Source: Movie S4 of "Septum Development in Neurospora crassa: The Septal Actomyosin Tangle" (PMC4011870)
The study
The authors tag actin and several other proteins with GFP, one per strain, and film living hyphae by laser scanning confocal microscopy to find out when and where each protein appears as septa (the cross walls that divide a hypha into compartments) are built.

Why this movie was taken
It follows actin over a stretch of one hypha during septation. The strain expresses Lifeact-GFP (green), which binds actin filaments; brighter green means more labelled actin. No drug or wounding treatment is described. There is a single panel, with one hypha crossing the field and no hyphal tip in view in the first and last frames. No clock is printed; the paper gives scan intervals of 0.5 to 13 s for its time-lapses in general, but not the interval for this movie. A scale bar is drawn without a value; its length is not stated for this movie.

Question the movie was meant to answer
How does the distribution of actin along the hypha change over time during septation, and does labelled actin move between different places?

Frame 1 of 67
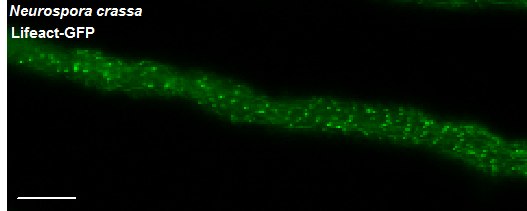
This hypha is a tube of shared, multinucleate cytoplasm that grows at its tip, which lies outside the field, and is partitioned behind the tip by septa, cross walls that usually keep a central pore. In filamentous fungi generally, formins nucleate actin filaments at the chosen site, myosin II and tropomyosin join them, and the filaments gather into a contractile ring at the plasma membrane. The ring constricts while chitin synthases and other enzymes lay down wall behind it. Actin also forms small Arp2/3-dependent patches, mostly linked to endocytosis, and cables that guide vesicles; all of these draw on a common actin pool. Lifeact-GFP binds filaments reversibly, so the movie can show where they accumulate and whether labelled structures travel to a septation site, although a local gain could also come from new assembly there.

At this moment the hypha has not visibly committed to a septation site. Its labelled actin is spread along the whole stretch as many small puncta, probably patches, over a diffuse haze that likely includes unbound Lifeact and probe on monomeric actin. No transverse band, ring or ingrowing wall is evident, and no long cables stand out, though fine filaments could be missed at this coarse sampling. The puncta are somewhat denser in some stretches, but one frame cannot show whether that matters.

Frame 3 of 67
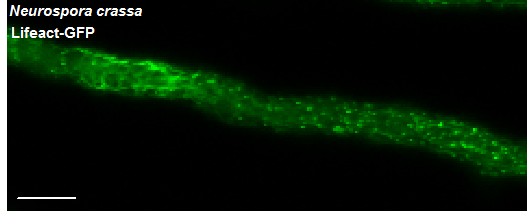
The hypha has begun assembling a local filamentous actin network, probably the first step toward choosing a septation site. Within two frames, one stretch a few hyphal widths long changes from scattered puncta to an interlaced mesh. Short filaments and a brighter cluster at the cell edge come first. Lifeact-GFP then brightens across the whole stretch, with streaks running mostly lengthwise along both sides and a few crossing the hypha. The rest of the hypha stays punctate, so a focus shift or a general rise in signal is an unlikely explanation.

Formins activated at the cortex are probably nucleating and elongating these filaments from monomers in the shared cytoplasm, while myosin II and tropomyosin may be starting to bundle them; none of these proteins is labelled here. No stream of patches from neighbouring stretches is evident, which leans toward local assembly, although fast movement between scans could be missed. The mesh is still broad, with no compact ring or constriction.

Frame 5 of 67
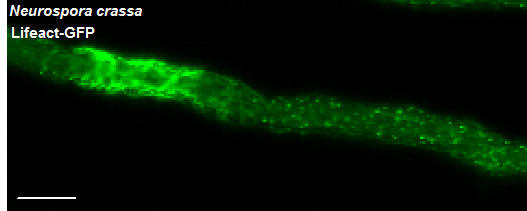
The hypha is thickening its actin mesh into bundles, the stage known in *Neurospora* as the septal actomyosin tangle, a broad network that precedes the ring. Over these two frames Lifeact-GFP brightens steadily within the same stretch, and the fine streaks merge into heavy cables along both sides. Two bands now cross the hypha, a broad one toward one end of the mesh and a narrower, oblique one toward the other. Continued formin-driven assembly plus crosslinking and myosin II pulling would produce this, though only actin is labelled. The tangle has not yet gathered at one position, and neither band is shown to be the future ring; the cell outline is not pinched.

Just beside the tangle, on the side with the long punctate stretch, the cytoplasm has become smoother, with fewer puncta and a thin filament along its edge. Patches there may be disassembling and feeding monomer to the cables, but a slight focus change could also hide them. Farther away the puncta persist, with no visible procession toward the tangle.

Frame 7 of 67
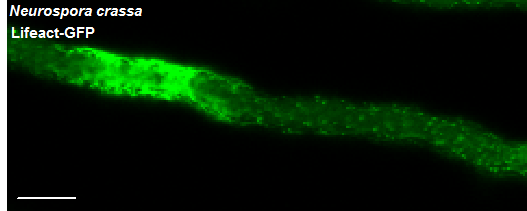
The hypha keeps adding filaments to the tangle, which is now a dense, nearly continuous mass with an asymmetric layout. Lifeact-GFP fills most of the gaps between the side cables, and near-saturation hides much of the inner structure. The crossing band at the end far from the long punctate stretch can still be followed, and it has shifted by about a tenth to a quarter of a hyphal width toward that stretch, so it is a moving bundle rather than one that simply dissolved. The densest actin now lies at the opposite end, where a ragged margin becomes a sharp, curved border across the hypha. Myosin II pulling bundles together could explain both changes, though an organelle excluding filaments from the darker cytoplasm beyond could also shape the border. This border is not yet a ring: the mass behind it is still longer than the hypha is wide, and the outline is not pinched.

Just past the border, actin strengthens along one side of the cell, still connected to the tangle. Farther along, puncta look fainter and sparser, as expected if patches and cables compete for monomer, though bleaching or focus could contribute. No patches are seen travelling in.

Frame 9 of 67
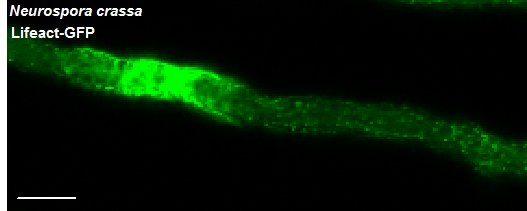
The hypha has begun compacting the tangle, and it does so from one end. The end farther from the long punctate stretch retreats by roughly a hyphal width, leaving a dimmer lattice and thin cortical filaments, while the curved border at the opposite end barely moves. The remaining mass, now about two hyphal widths long, becomes more solid. Myosin II sliding antiparallel filaments together would draw the mesh in this way, but disassembly at the retreating end with continued assembly in the middle would look similar. Near-saturated signal hides whether total actin is still rising.

Beyond the fixed border, actin now strengthens along both sides of the hypha around a darker core, so this extension is probably a cortical sleeve, with organelles or central cytoplasm excluding filaments. Actin is therefore redistributing within and beside the tangle; the distant puncta persist without visibly streaming toward it. No ring or ingrowth has formed.

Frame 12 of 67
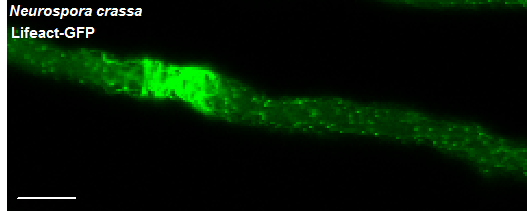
The hypha is hauling transverse actin bundles along its cortex as it compacts the tangle. Over three frames the rear end retreats another half hyphal width or so toward the long punctate stretch. Two bundles there, one at the sharp rear edge and a fainter one behind it, keep their identity from frame to frame as they advance, the edge bundle by about half a hyphal width and the fainter one by about a third. At the front, the curved border gives way as Lifeact-GFP fills the dark core step by step, so that border was a temporary edge rather than a fixed anchor. The cortical sleeve also shortens, its far arm drawn back or disassembled. The cell outline stays put, which rules out drift.

Filaments at the rear now run mainly across the hypha, whereas early streaks ran lengthwise. Because individual bundles can be followed, pulling, probably by myosin II, fits better than assembly in front with disassembly behind, although both may contribute and only actin is labelled. The vacated stretch keeps only short cortical filaments and puncta. No single ring or pinching is visible, and puncta elsewhere show no directed stream inward.

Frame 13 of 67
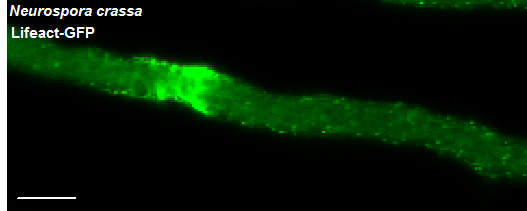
The hypha is now being sampled deeper, probably near its median plane, and this shows that the tangle is mainly a cortical structure. Puncta everywhere drop out of the interior and line both edges around smooth cytoplasm, as expected for membrane-associated patches. A change in focus explains this hypha-wide switch in one frame better than sudden patch disassembly. In the tangle, Lifeact-GFP is likewise strongest against both sides, joined by a fainter band that may be blurred cortical actin from above and below.

Some compaction still looks real, because the cortex itself changes. Its heavy actin is now concentrated within roughly one hyphal width at the front, while the former rear edge is reduced to beads and one clump. Myosin II pulling or rear disassembly remain possible causes. This view weakens my earlier claims about the dark core filling and patches dissolving, which could partly reflect focal depth. The belt is still too broad to call a ring, and the wall shows no ingrowth.

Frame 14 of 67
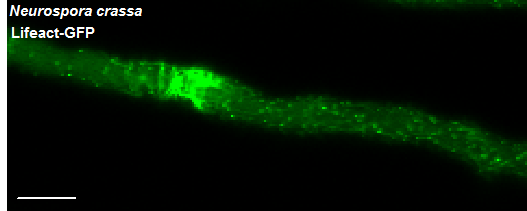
The hypha is organizing part of its tangle into hoops around the cell. The focal plane has returned toward the near surface, since puncta again cover the face of the whole hypha and its outline looks slightly narrower. That supports reading the previous frame as a deeper section, in which the patches had not disassembled.

In this surface view, Lifeact-GFP at the tangle's rear marks a thin bundle running straight across the hypha, with a heavier transverse band just ahead of it. Together with the earlier sharp rear edge, they suggest cortical filaments are turning from lengthwise to circumferential. Myosin II sliding and crosslinking probably drive this, although selective loss of lengthwise filaments could leave the same pattern.

Ahead of these bands the actin is still irregular, with a thick arm along one side and a shorter oblique arm along the other. The hoops have therefore not merged into one ring, and no ingrowth is visible. The change of focus prevents judging whether total actin changed, and no patches are seen streaming in.

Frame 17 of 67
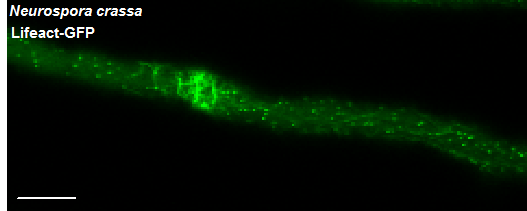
The hypha is drawing its tangle into a shorter cortical belt, about one hyphal width long, by bringing hoops together. The thick arm along one side shortens first, and the solid mass narrows into a stout transverse band. The thin bundle at the rear moves up to the heavier band ahead of it and joins it within about two frames, while that heavier band thins and creeps only slightly forward. By the end, Lifeact-GFP resolves three roughly transverse bundles, with a lengthwise filament tying the rear one to the middle. Myosin II working through such links could draw neighbouring hoops together, though loss of filaments between the remaining ones would also separate them.

The belt dims markedly, which could reflect net disassembly as the tangle is pruned, but a more superficial focal plane would also lower the signal and sharpen the filaments, so actin loss is not established. Farther back, a thin transverse filament crosses the otherwise cleared stretch. It is not new: it has advanced in every frame, by about a third of a hyphal width in all, so it is a bundle still travelling toward the belt. Puncta just ahead of the belt show no consistent inward path, and there is no single ring or ingrowth.

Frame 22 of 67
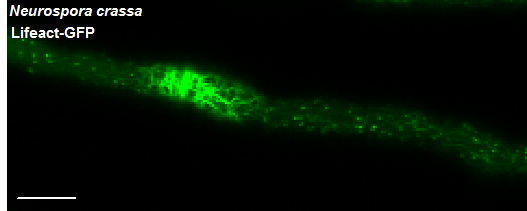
The hypha is rebuilding its tangle around the belt, so compaction is not a one-way process. The belt first tightens into a heavy transverse block. Lifeact-GFP then extends out on both sides: ahead, a branched mesh of mostly lengthwise filaments spreads more than a hyphal width into cytoplasm that held only puncta, while behind, a lattice refills the cleared stretch. Puncta still cover the cell face, so a focus change alone is unlikely. Renewed formin-driven assembly along the cortex is probable.

The brightest band changes identity. The rear hoop of the belt, earlier the weaker one, creeps a little farther forward, stops and brightens until it dominates, while the formerly strongest middle hoop stays where it was and fades in relative terms. The rear hoop has therefore reached a place where it holds still, probably the future ring position. Behind it, a transverse bundle in the lattice brightens and advances until the two nearly meet. Myosin II is probably pulling that bundle in, with filament growth between them also possible. The recovered signal argues against lasting pruning. The distant puncta dim slightly, consistent with a shared monomer pool or bleaching, but none visibly stream in. No single ring has formed, and no ingrowth is visible.

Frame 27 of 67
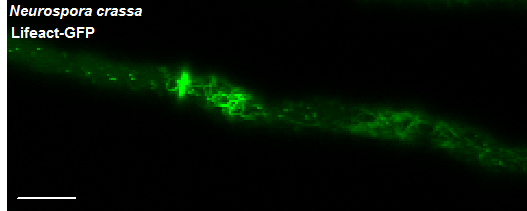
The hypha has now formed a compact transverse actin band, probably the contractile ring seen side-on, and so has committed to a septation site. The rear bundle and main band first become one mass, which narrows within about two frames to a sharp bar across the hypha and then holds its position, where the belt's rear hoop had already stopped. This supports the idea that neighbouring hoops are drawn together, probably by myosin II, with disassembly trimming the rest. In wild-type *Neurospora* this coalescence of the tangle takes 2-3 minutes [PMC3998894]. The rear lattice shrinks to a few filaments still attached to the ring, but no clear ingrowth or constriction is visible.

The remaining tangle does not all enter the ring. Its mesh first lengthens away from the ring, then a gap opens as its ring-side end dims. At the same time much of the punctate pattern ahead gives way to fine lengthwise filaments. By frame 25 they run along the whole stretch beyond the mesh, and two frames later a brighter mesh, probably a second tangle, stands several hyphal widths farther on. These filaments join the two regions, so transport of actin along the cortex is possible; their direction of movement cannot be read at this sampling, and local formin-driven assembly fed by released monomer would look similar. No bulk transfer is seen.

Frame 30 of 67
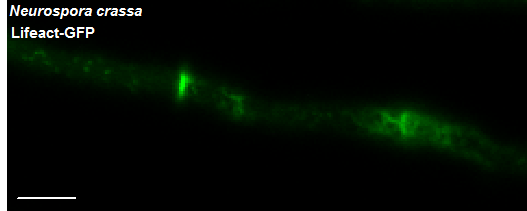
The hypha is maturing its first ring while dismantling the leftover mesh beside it and building up the second tangle. The ring holds its position, sheds most of the filaments trailing behind it and thins along the hyphal axis, as expected if myosin II and crosslinkers pack the filaments. Its visible span shortens a little, but the cytoplasmic signal also falls by about half, so the section is probably rising toward the cell surface and constriction is not shown.

The leftover mesh fades frame by frame, first on its ring-facing side, leaving a small hooked remnant at its far end. Because that remnant stays in place and does not approach the ring, disassembly, perhaps by cofilin, fits better than incorporation. Meanwhile the second tangle brightens and gathers around a short transverse band, probably an early bundle for another septum. These opposite trends argue against focus or bleaching alone. Released monomer could be feeding the second site through the shared cytoplasm. The fine filaments between the sites are no longer clear, which the shallow focus may explain, so transfer remains inferred.

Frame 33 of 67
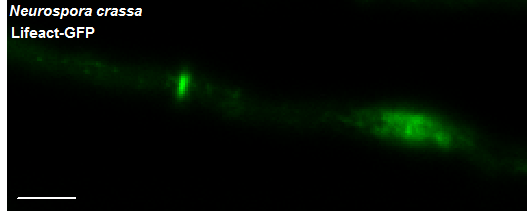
The hypha is taking its second tangle through the same sequence as the first, from open mesh to dense mass and then compaction. Lengthwise and branching filaments first thicken on both sides of the short transverse band, and Lifeact-GFP then fills most of the gaps. The end farther from the ring draws in: a forked bundle there shortens within two frames to a clump at one cell edge, slightly closer to the band. Myosin II hauling filaments inward is probable, though disassembly of the fork would look similar. The band broadens as the mass fills in, but its brightest line can still be followed and shifts by about a sixth of a hyphal width away from the first ring, so it is moving along the cortex as the early bundles of the first tangle did.

The first ring stays in place. The cytoplasm and puncta have almost vanished from view, so the section is now very shallow and the ring's span says little about constriction. The leftover hook beside it breaks down to faint specks without moving toward either site, strengthening the case for disassembly. Its actin could be recycled into the second tangle as diffusing monomer; no labelled structures are seen crossing the stretch between them, though faint filaments would be missed at this focus.

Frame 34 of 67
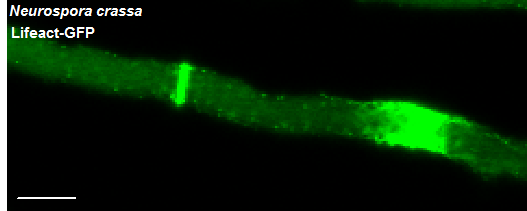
The hypha is again sampled near its median plane, so most of this one-frame change is optical: the cell looks wider, and its puncta line both edges around smooth cytoplasm. The apparent surge in the second tangle therefore cannot be read as sudden assembly.

This depth does show how the actin is arranged. The first ring reaches from one cell edge to the other, so it has not measurably constricted, and its shorter span in the shallow sections just before was optical. A bar rather than two edge spots suggests that the optical section is thick enough to include the ring's upper or lower arcs. At this depth no leftover mesh remains beside it, so that mesh has been taken apart.

The second tangle ends abruptly at a straight transverse bundle on the side away from the ring, near the earlier edge clump, which may have been part of it. Its ring-facing end instead frays into cortical arms around a darker core. Filaments are probably turning circumferential at the far end first, as in the first tangle, but near-saturated signal hides the interior.

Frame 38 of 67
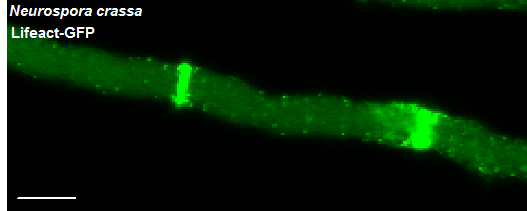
The hypha is condensing its second tangle into a compact transverse band, probably a new contractile ring seen side-on. The focal plane stays near the median, with puncta still lining the edges, so this narrowing is real. The end away from the first ring draws in over the first two frames, by about a third of a hyphal width, and then nearly stops. The ring-facing end advances steadily through the whole interval, and the dense core shrinks from about one and a half hyphal widths to less than half. Lifeact-GFP thus gathers from both sides onto a position inside the old tangle, close to its far end, so the straight far bundle was not the final site.

Myosin II pulling cortical filaments together is likely. The ring-facing arms break into edge beads and dwindle, leaving a faint haze, so disassembly probably contributes too; saturation hides how much actin was packed rather than lost.

The first ring still spans the cell, with no detectable constriction. No labelled structures pass between the two sites in this plane, and condensation here looks local.

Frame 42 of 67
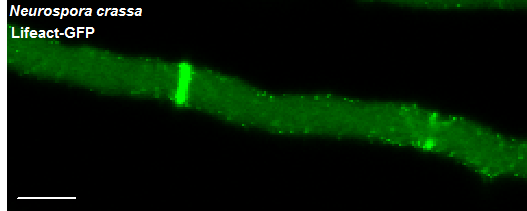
The hypha is taking its second actin band apart soon after condensing it, so my reading of it as a newly committed contractile ring was premature. The band first finishes drawing in, shifting about a fifth of a hyphal width farther from the first ring until its ring-facing side reaches the edge that had already stopped. Lifeact-GFP there then drops below saturation and fades most in the middle, leaving a weak patch at one cell edge and a brighter one at the other. A shift to a cleaner median section could turn a ring into two edge spots. However, the edge signal falls too, and the first ring stays a bright, continuous bar, so focus or bleaching alone is unlikely. Net filament disassembly, perhaps by cofilin or myosin-driven breakage, fits better. The two remnants stay at the cortex rather than converging, which argues against constriction.

The ring-facing haze also fades in place, without filaments crossing to the first ring. That ring still spans the cell and becomes slightly narrower along the hypha and slightly weaker, so the actin lost here is not visibly accumulating in it. The released monomer may return to the shared cytoplasm.

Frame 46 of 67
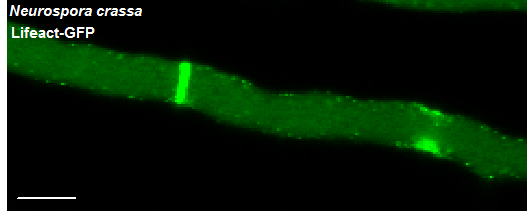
The hypha is reassembling actin at the second site, so the loss there was not a final abandonment. Lifeact-GFP first falls to its weakest, with faint specks at both edges. A clump at the cell edge that kept the brighter remnant then grows over the next three frames until it saturates. The opposite edge stays dim until the last frame, when a lengthwise cortical streak appears almost directly across from it.

The regrowth is centred close to the old band, so cortical cues there, perhaps active formins, probably outlasted the filaments and are nucleating new ones. The sharper median section in the last frame may exaggerate the streak's sudden return, but the clump was already growing. Both deposits are longer along the hypha than the earlier edge spots, suggesting a new cortical tangle rather than a ring, though actin above and below this plane is unseen.

The first ring still spans the cell, and no filaments or patches stream between the sites, which favours local assembly from monomer.

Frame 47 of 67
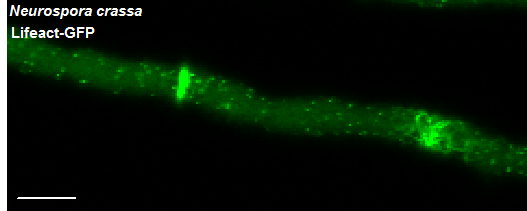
The hypha has a broad, irregular actin tangle at its second site, not a ring. The focal plane has returned to the near surface, since puncta again cover the cell face and the outline narrows, so this view mainly reveals cortical actin that the median section missed and cannot measure new assembly. Lifeact-GFP shows short, curved and looping filaments between a dense clump and the opposite side, with finer strands fraying toward the first ring. This supports the idea that the two edge deposits belonged to one cortical mesh, probably nucleated by formins and not yet aligned by myosin II.

The view also limits my account of the second band's disassembly: the loss was seen only near the median plane, and filaments on the near face could have survived.

The first ring looks shorter, but so does the cell's width, as expected from a shallower section, so constriction is not shown. Patches flank it on both sides, but one frame cannot show whether they are moving.

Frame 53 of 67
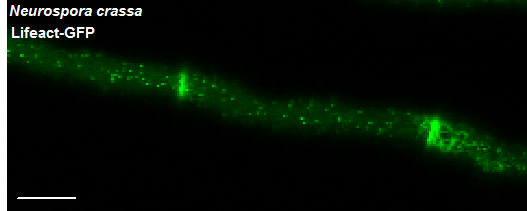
The hypha has rebuilt its second tangle into a compact transverse band, probably a contractile ring in surface view. For about three frames Lifeact-GFP brightens and spreads as mesh on both sides of the clump, while a dense bar emerges within it. The bar then stays in place and narrows as the mesh thins, first on the ring-facing side; loops of filaments persist on the other. Formin-driven growth followed by myosin II packing and disassembly would fit this order. Rebuilding close to the old band supports a persistent cortical cue, though the earlier dispersal warns against calling this one committed.

Meanwhile the first ring thins, dims and shortens from both ends, losing about a third of its visible span and of its signal. The cell's outline narrows only slightly, and the second bar shortens much less, so a shallower plane explains only part of this. A ring constricting away from the near surface would shorten in just this way, because a fixed shallow section would cut a shorter arc of a smaller hoop. Loss of filaments, starting at the edges, remains possible. Actin could be passing between sites as monomer, but no labelled structures are seen travelling.

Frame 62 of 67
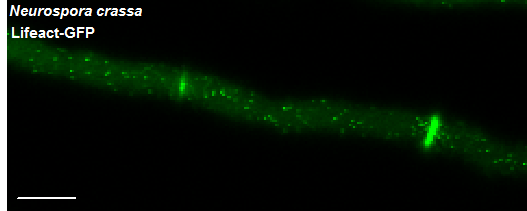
The hypha has cleared the rest of its second tangle and now holds a clean contractile ring there, probably committed this time. The looping filaments beyond the ring fade within about three frames, leave lengthwise streaks, and then give way to scattered puncta. They disappear largely in place rather than visibly reeling in, so disassembly, perhaps by cofilin, explains most of the loss, although myosin II may have pulled in the nearest strands. The ring stays put. It briefly shortens and dims along with the whole view and then recovers fully, so that dip was focus, and it shows no constriction.

The first ring does not recover when the second does. It stays at about two-thirds or less of the second ring's span, keeps weakening, and ends as a short bright segment near the middle of the hypha, with faint extensions toward the edges. Because both rings lie in the same section of one hypha, this difference is probably real. The first ring has probably begun constricting inward from the near surface, perhaps while also losing actin, though uneven filament loss could look similar and neither membrane nor wall is labelled. Puncta lie beside both rings at times, perhaps endocytic patches recycling septal membrane, but no labelled structures are seen travelling between sites.

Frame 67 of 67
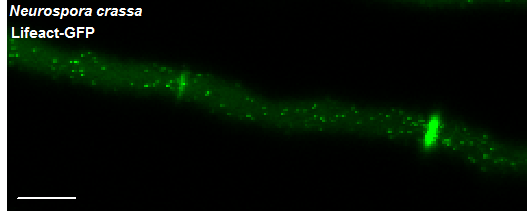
The hypha ends with its two septation sites at different stages: the second keeps a strong contractile ring, while the first has lost most of its detectable ring actin. The second ring holds its position and span, but its saturated band becomes slightly thicker along the hypha. Added filaments are possible, though saturation or a small tilt could look the same, and constriction there is not shown.

The first ring flickers between a thin line and a short bright segment, and at its longest still spans clearly less than the second ring. The final frame again shows a short segment with faint extensions. Continued constriction beneath this shallow section fits, because the ring would sink out of focus as it shrinks; gradual filament loss would also dim it. The wall is unlabelled, so septum completion cannot be judged.

Patches flank both rings in changing positions, perhaps retrieving septal membrane, without a consistent path. Across the movie, labelled bundles move within each site by up to nearly two hyphal widths. Between sites, fine lengthwise filaments briefly filled the gap as the second tangle began, but no structure was followed from one to the other. A shared monomer pool, filament transport or both could link them.

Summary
A septating hypha builds each cross wall at an actin ring, which in *Neurospora* condenses from a broader tangle of filaments [PMC3998894]. Times are frame numbers, because the scan interval is unknown. Actin begins as scattered puncta, probably endocytic patches (frame 1). By frame 3 one stretch assembles a filament mesh, which thickens into a tangle whose transverse bundles travel along the cortex (frames 5-19). The tangle compacts, partly re-expands (frame 22), and condenses into a first ring by frame 27. Leftover mesh beside the ring then breaks down (frames 27-33), while a second tangle forms several hyphal widths away. That tangle condenses (frame 38), largely disperses in the median plane (frames 42-43), regrows (frames 44-50) and becomes a clean ring (frames 53-62). From about frame 50 the first ring shortens and fades, probably beginning to constrict beneath the near surface, while the second stays strong. Formins, myosin II and cofilin probably drive assembly, packing and loss, but only actin is labelled. Wall ingrowth cannot be judged.

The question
The movie answers this partly. It clearly shows actin changing from scattered puncta to a tangle and then a ring at one site (frames 1-27), and again at a second (frames 27-62), with the first ring weak and the second strong at the end. Within a site, labelled actin does move: transverse bundles keep their identity and converge, one of them advancing nearly two hyphal widths to the future ring position (frames 5-19), and the second site's band drifts about three-quarters of a width in the same direction (frames 29-42). Between sites, fine lengthwise filaments fill the gap around frame 25, just as the second tangle begins, but I could not follow any structure across. In the companion myosin II movie of this study, filaments leave a new septum toward the next site, so transport is plausible here; recycled monomer is the alternative. Coarse sampling, saturation and focus changes (frames 13-14, 27-34 and 47) limit this, especially for fast movement and total actin.

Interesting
First, the second site loses most of its median-plane band and rebuilds a ring at nearly the same position (frames 38-62). A cortical cue may outlast the filaments. I am moderately confident, since near-surface filaments could have survived. Z-stacks of Lifeact with a tagged formin or the Rho GTPase RHO-4 would test it.

Second, the second tangle grows as the first site's leftover mesh dissolves (frames 27-33), after filaments have bridged the gap (frame 25). The first site may hand actin on, as filaments or as monomer, or the sites may compete for it. The timing is fairly clear, but the link is a guess. Photoconverting actin at the first site, or ablating one ring and measuring the other, would test it.

Third, the first ring shortens to about two-thirds or less of the second ring's span in the same shallow section (frames 57-67), although the two matched the cell's width when first clean. This is probably early constriction, which elsewhere begins more than five minutes after the tangle appears [PMC3998894]. I am moderately confident, because uneven filament loss could mimic it. Lifeact with a membrane dye in z-stacks would decide.

